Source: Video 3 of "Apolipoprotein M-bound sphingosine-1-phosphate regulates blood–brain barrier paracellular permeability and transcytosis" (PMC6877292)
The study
ApoM carries most of the signalling lipid sphingosine-1-phosphate (S1P) in blood. The authors use two-photon microscopy in living, anaesthetised mice, through a craniotomy over the somatosensory cortex, to test what apoM does for blood-brain barrier permeability.

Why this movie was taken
It shows apoM-deficient (Apom-/-) mice, not drug-treated; companion movies show other groups. Three panels, one per fluorescent tracer injected into the blood: left, FITC-dextran (10 kDa); middle, Alexa Fluor 488 (0.643 kDa); right, sodium fluorescein (NaFluo, 0.365 kDa). Tracers were given to the same animal in this order, 30 min apart; each recording starts 1 min after its injection. Each frame is a maximum projection of a 114 µm deep stack containing pial and penetrating vessels and capillaries, one stack per minute, 0 to 30 min. Colour is fluorescence relative to the first stack of that recording (scale 1 to 5, black to white), not raw brightness. Scale bar 100 µm.

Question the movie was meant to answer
Does each tracer's signal in the brain tissue change over 30 min, and does this differ between tracers?

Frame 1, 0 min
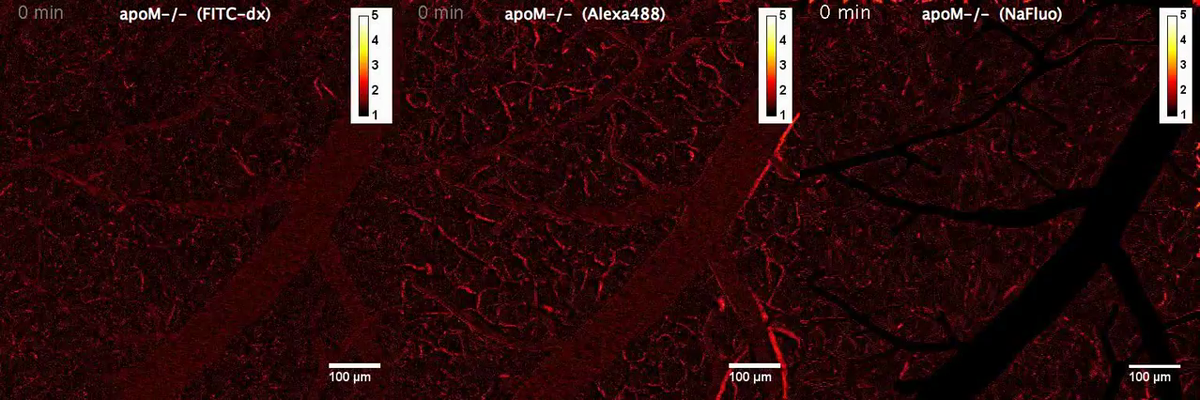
The neurovascular unit is being filmed in living somatosensory cortex, where a large pial vessel and its branches overlie penetrating vessels and a capillary mesh. Brain endothelial cells normally seal the blood off with tight junctions and sparse vesicular transport, supported by pericytes and astrocyte endfeet. S1P acting on endothelial S1P receptors, notably S1P1, is known from other work to help maintain that seal. These mice lack apoM, the main plasma carrier of S1P, so the endothelium probably receives a weaker signal. The three tracers, of decreasing size, test whether the barrier leaks and up to what size: a loosened junction should pass fluorescein more readily than 10 kDa dextran.

At the start, no tracer shows a cloud in the parenchyma, and the tissue reads about the same in all three panels. With dextran and Alexa, the large vessels are slightly above their reference level, and many capillaries stand out with Alexa, probably from small differences in plasma dye or vessel position. With NaFluo, the large vessels are at or below reference; because the scale stops there, this stack cannot show how fast fluorescein is clearing. A first stack divided by itself should be uniform, so the reference is probably not exactly this stack, and these differences are not yet evidence of leakage.

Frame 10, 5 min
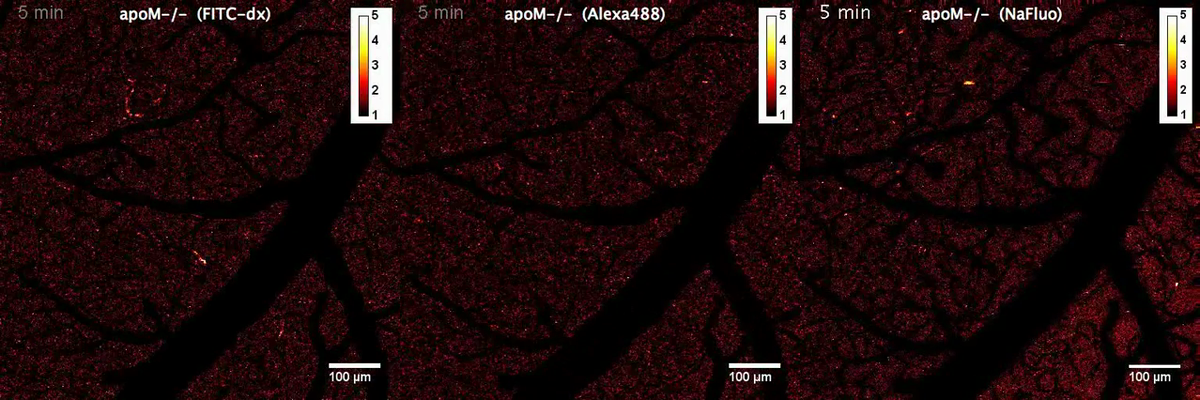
The plasma is losing tracer while the brain tissue begins to gain the smallest one. Pial vessels carrying dextran and Alexa fall to or below reference within about 2 min, and the capillaries that stood out with Alexa fade with them, which favours falling plasma dye over leakage. All three tracers, including 10 kDa dextran, are small enough for renal filtration, so clearance probably explains most of the fall.

With NaFluo, the parenchyma separates from the other two tracers at about 3 to 4 min, most clearly beside the large vessel's side branch, where it reads about 1.4 by 5 min. The small rise in speckle at 3 min is shared by all three panels, so that part is not dye entry. Capillaries now stand out as dark channels in the tissue. Tissue gaining dye while its blood supply loses it points to fluorescein crossing the endothelium and staying in the interstitium. With dextran and Alexa, the tissue shows mainly fine speckle, probably ratio noise in dim tissue, so the barrier still appears to hold them back. Dextran's few bright segments follow capillary-like paths and could be capillaries that refilled or shifted, or local uptake.

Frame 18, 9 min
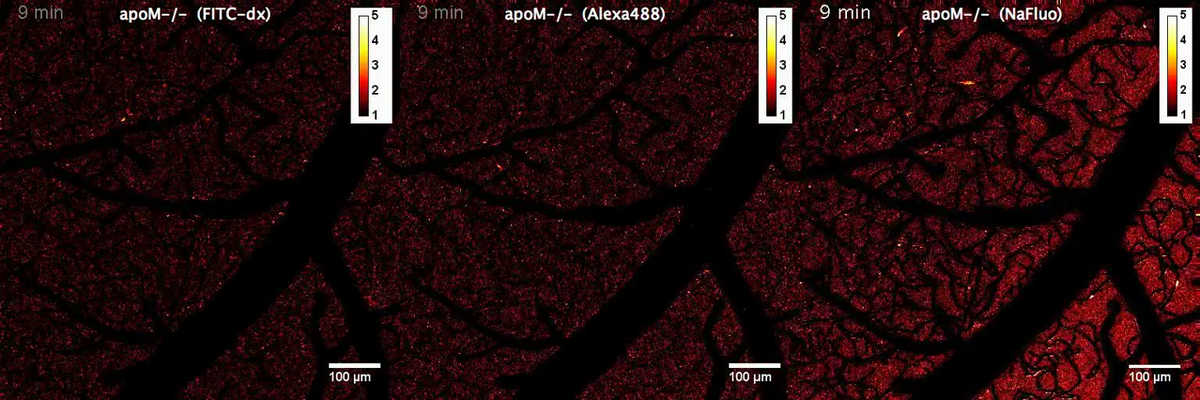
Sodium fluorescein keeps building up in the parenchyma while the endothelium still largely holds back dextran and Alexa. NaFluo signal climbs steadily from stack to stack, reaching about 1.7 times baseline around the large vessel's side branch; tissue just across that vessel follows at about 1.5, and the more distant cortex at about 1.4. The capillaries stay below reference, now sharply outlined against the filling tissue.

Each patch between capillaries brightens evenly, without halos, which suggests entry along much of the capillary bed rather than at a few breaks. Small dyes should diffuse across such gaps within seconds, though, so stacks a minute apart cannot locate the leak sites. The regional difference could mean leakier vessels or a dimmer starting signal there.

Dextran's bright capillary-like segments mostly fade by 9 min, which favours transient capillary changes over local uptake. The selectivity fits a small-solute leak, probably through loosened junctions, but fluorescein's greater lipophilicity or transporter handling could contribute, and attributing it to apoM loss needs the control mice.

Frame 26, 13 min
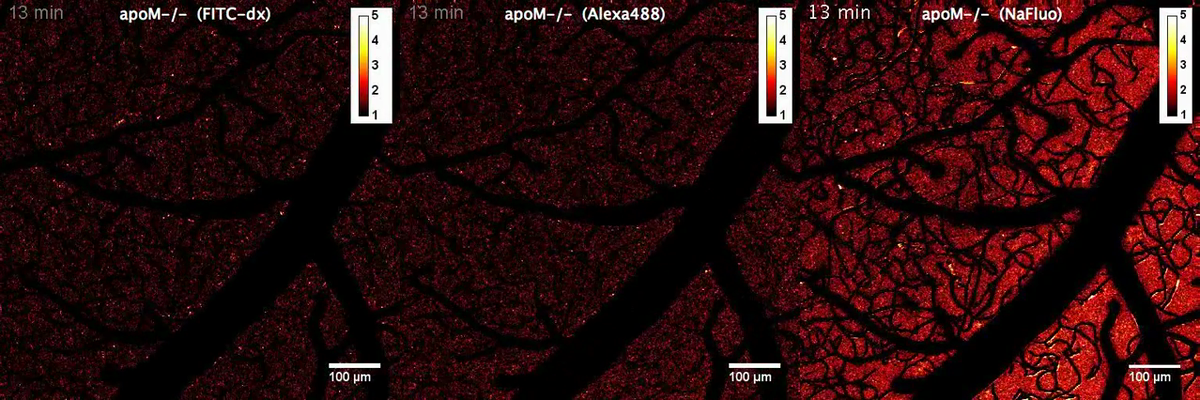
Sodium fluorescein is still entering the cortex across its whole microvascular bed, with no sign of a plateau by 13 min. The parenchyma beside the large vessel's side branch has just passed twice baseline, and the tissue across the vessel, which lagged at 9 min, reaches about 1.8. The more distant cortex is rising too, to about 1.5 to 1.6, so the leak is widespread rather than confined to one territory, although uneven permeability or an uneven starting signal could still explain the gradient.

Capillaries remain dark because their plasma holds less dye than at the first stack; it may still hold more than the interstitium, so net influx can continue even as the blood clears. The thin bright edges beside some capillaries probably reflect slight vessel shifts, not focal leaks.

Tissue signal for dextran stays near baseline, if anything slightly dimmer. Alexa does not dim: beside the side branch it is up by about 0.05, too little to distinguish from drift. The near-exclusion of Alexa suggests a selective small-solute permeability, not gross barrier breakdown, though charge and lipophilicity also distinguish these dyes.

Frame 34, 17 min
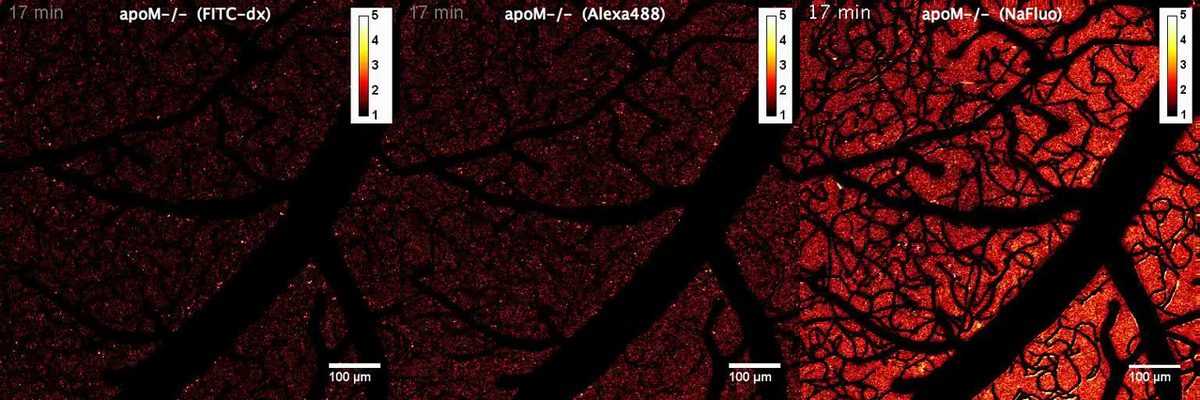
Sodium fluorescein keeps accumulating in the cortical interstitium at a fairly steady pace, so influx still exceeds removal by efflux transport and interstitial drainage. The parenchyma beside the side branch climbs to nearly two and a half times baseline. The more distant cortex, at about 1.8 to 1.9, only now passes the level reached beside the side branch at 9 to 10 min. It gains at a similar pace, and the signal grades smoothly between the two without an advancing edge. That fits local entry throughout the capillary bed, later or slower in the distant cortex, but sideways spread from a leakier territory could also smooth the gradient.

Tissue around the blunt end of a branch, probably where it dives into the cortex, shows no bright cuff, so the penetrating vessel does not stand out as a main leak site. The few very bright spots and streaks stay fixed without expanding, unlike growing focal leaks.

Dextran shows no tissue gain, and Alexa has crept up by less than 0.1, so the endothelium keeps its selectivity. Because fluorescein was injected last, gradual barrier loosening from anaesthesia or laser exposure remains possible; controls given the same sequence would test this.

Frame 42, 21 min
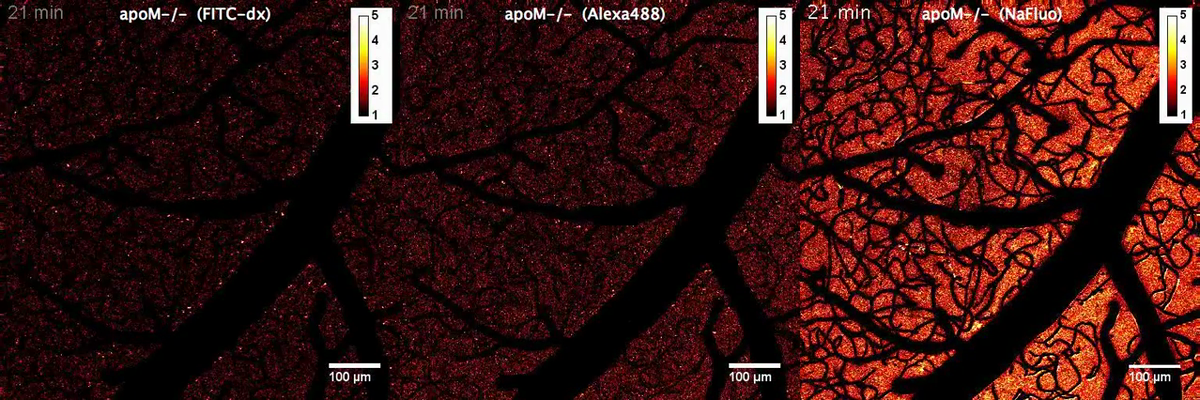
Sodium fluorescein is still crossing into the cortex faster than it leaves, 20 min after the plasma began to clear. The parenchyma beside the side branch reaches about 2.7 times baseline, and the more distant cortex passes twofold. The steady climb suggests that the blood still supplies dye and that organic-anion transporters, which appear to carry fluorescein from brain to blood in mouse brain slices (PMC11513102), do not yet balance entry.

The tissue rises together across the capillary mesh, still without perivascular halos. However, a maximum projection keeps only the brightest depth, so dye leaking from pial or dural vessels and soaking in from the surface could also contribute. A thin bright edge along one pial branch has emerged over the last few minutes. It hugs the wall, which fits the vessel shifting or widening slightly over tissue that was dim at the start better than a spreading leak, although dye held along the wall is possible.

Dextran shows no tissue gain. Alexa beside the side branch is about 0.1 above its early level, very small next to fluorescein. Each was followed for its own 30 min run, so their exclusion is not explained by shorter exposure.

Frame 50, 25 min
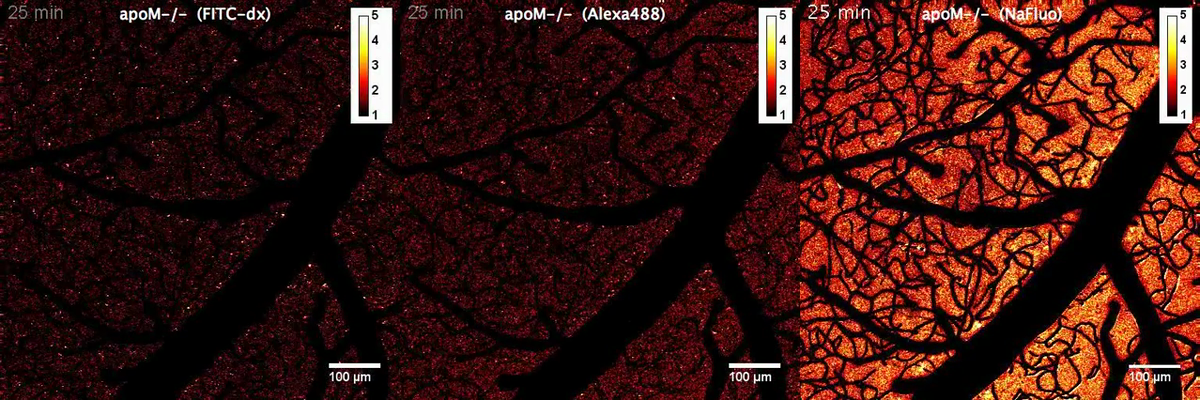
Sodium fluorescein is still accumulating in the cortical interstitium at much the same pace as over the previous four minutes. The tissue beside the side branch rises from about 2.7 to nearly threefold baseline, and tissue just across the large vessel almost catches it at about 2.85. The more distant cortex reaches about 2.3 to 2.5, so it gains without closing its gap. Entry therefore still outpaces removal in every region, even where the ratio rose first, although falling plasma dye should be weakening the driving gradient.

The bright edge along the pial branch persists and sharpens along part of the wall but stays a thin line. A growing focal leak should broaden, so a small lasting vessel displacement remains the likelier cause.

Dextran still shows no tissue gain, and Alexa's slight rise has levelled off, so permeability remains selective for fluorescein. One caution is that scattered fluorescence from vessels contributes to the tissue baseline and falls as plasma clears, so it could hide a very small Alexa leak. The ratios therefore show direction and timing, not the amount of each dye that crossed.

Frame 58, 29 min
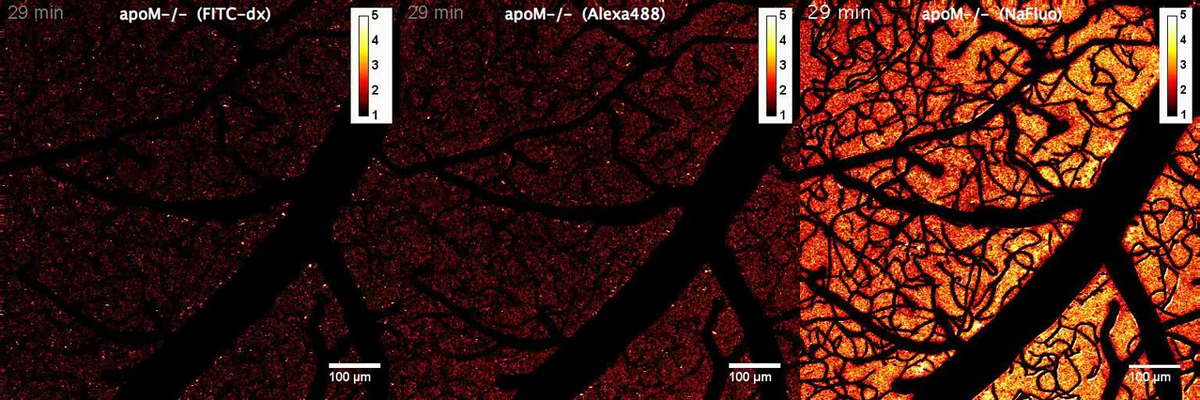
Sodium fluorescein is still building up in the cortical interstitium near the end of the run. The parenchyma on both sides of the large vessel now slightly exceeds threefold baseline, and the more distant cortex reaches about 2.5 to 2.7. The tissue across the vessel has caught up with that beside the side branch, whereas the farthest cortex remains about 0.7 below. The climb beside the side branch is a little slower than around 9 to 13 min, as expected if the driving gradient is shrinking, but the blood probably still supplies enough dye to outpace efflux and drainage.

The bright edge along the pial branch stays in the same place as a thin line, which still fits vessel displacement better than a leak.

Dextran ends without tissue gain and Alexa with a slight one of about 0.1. In these mice the endothelium is therefore clearly permeable only to fluorescein. In other work, targeting endothelial S1P1 (cited in PMC10454107) or losing the junction protein claudin-5 (cited in PMC6739961) opens the barrier size-selectively. Weak S1P signalling could produce a milder version, but this movie cannot separate junctional from transcellular passage, or show without controls that apoM loss is the cause.

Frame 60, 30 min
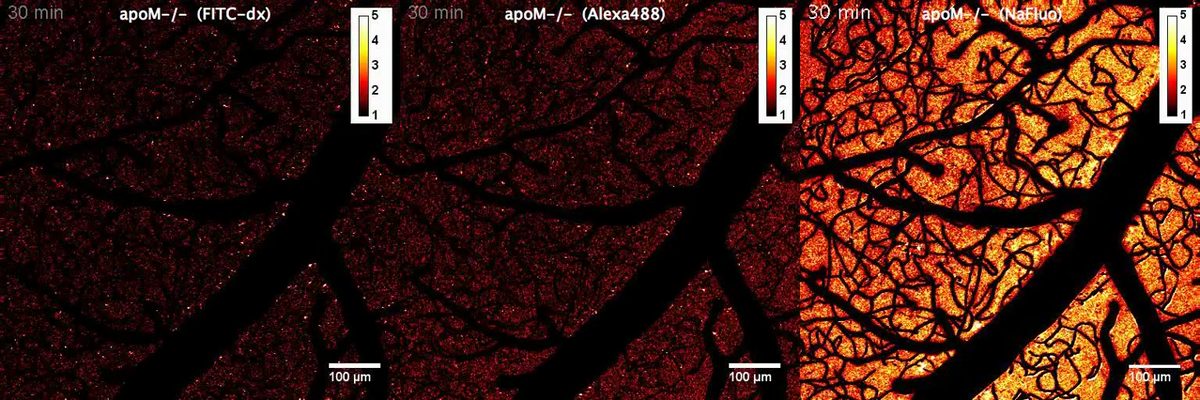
The neurovascular unit changes little over this last minute, but the direction holds. The cortical interstitium keeps the sodium fluorescein it has gained, a little over threefold baseline near the large vessel and about 2.6 to 2.8 farther away. Every region edges up again, by a few hundredths, in line with the preceding minutes, so influx has probably slowed but not stopped. The few very bright spots among the capillaries still do not spread, again unlike growing focal leaks.

Dextran still shows only speckle in the tissue, and Alexa only its slight early gain, so the endothelium ends clearly leaky to fluorescein alone. That plasma still supplies dye is an indirect inference, because the scale stops at 1 and cannot show how much remains in the vessels.

A mild, size-selective opening from weak S1P1 signalling would fit, but fluorescein's chemistry could also matter. The companion recordings bear on this: tissue fluorescein rises far less in wild-type mice and in Apom-/- mice given the S1P1 agonist SEW2871, which supports the link to apoM, although each shows a single field.

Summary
Brain endothelial cells normally seal blood from tissue with tight junctions and sparse vesicular transport, and S1P signalling helps maintain that seal in other work. In these mice, which lack the main S1P carrier, the barrier stays selective but passes sodium fluorescein. Pial vessels carrying dextran and Alexa start slightly above reference and fall to or below it within about 2 min, probably through renal clearance; fluorescein-filled large vessels are at or below reference from the start. Fluorescein then builds up in the cortical parenchyma, separating from the other tracers at about 3 to 4 min. Beside the large vessel's side branch it reaches about 1.7 times baseline at 9 min, twofold at 12 min, 2.4 at 17 min and threefold by about 26 min. Tissue just across the vessel catches up by 29 min, while the farthest cortex ends near 2.5. Capillaries remain as dark channels, because their plasma holds less dye than at the first stack. The tissue brightens without expanding halos, so entry is probably widespread. Dextran shows no tissue gain in its own 30 min run and Alexa only a slight one of about 0.1, which argues against gross barrier breakdown.

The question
Yes: tissue fluorescein rises to roughly two and a half to threefold over 30 min, while dextran stays near baseline and Alexa rises by only about 0.1. The movie answers the tracer comparison clearly for this field: the difference shows by 5 min, is plain at 9 min, strong at 17 min and largest at 30 min. The 0 min frames show no tissue cloud for any tracer.

It answers only partly what the difference means. Ratios do not give the amounts that crossed, and fluorescein was always injected last. Alexa's slight rise is matched in the companion wild-type recording, so it is not a sign of apoM loss. On its own, this movie cannot attribute the fluorescein leak to apoM loss. The companion recordings support it: averaged over comparable tissue, fluorescein ends near 1.4 in wild-type mice and 1.3 in Apom-/- mice given the S1P1 agonist SEW2871, against 2.0 to 2.4 in untreated Apom-/- mice. The wild-type rise under the same injection order also argues that order alone does not explain the leak. These are only one or two fields per group, and none separates junctional from transcellular passage.

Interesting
1. Cortex beside the side branch leads from about 4 min. It is halfway to its final level at about 14 min, against about 18 min in the most distant cortex, whose gap widens to about 0.6 by 17 min and then holds; only tissue just across the vessel catches up. Permeability may vary between vascular territories. A dimmer starting signal alone would scale the rise but not delay it, although falling scattered light from vessels could mask an early rise. Confidence: high in the pattern, low in the cause. Test: calibrated dye concentrations, with arterioles and venules identified.

2. Fluorescein keeps accumulating long after plasma begins to clear. The climb slows somewhat beside the side branch, but no region stops rising. Remaining plasma dye may outpace efflux and drainage. Confidence: high in the continued rise, moderate in the cause. Test: blood sampling alongside imaging, and blocking organic-anion transporters.

3. Tissue fills without halos, and the branch end that probably dives into cortex shows no bright cuff. Entry may be spread along capillaries, but diffusion between stacks would erase halos, and the projection could include dye soaking in from the surface. Confidence: low to moderate. Test: fast imaging at single depths immediately after injection, comparing deep capillary beds with the surface.

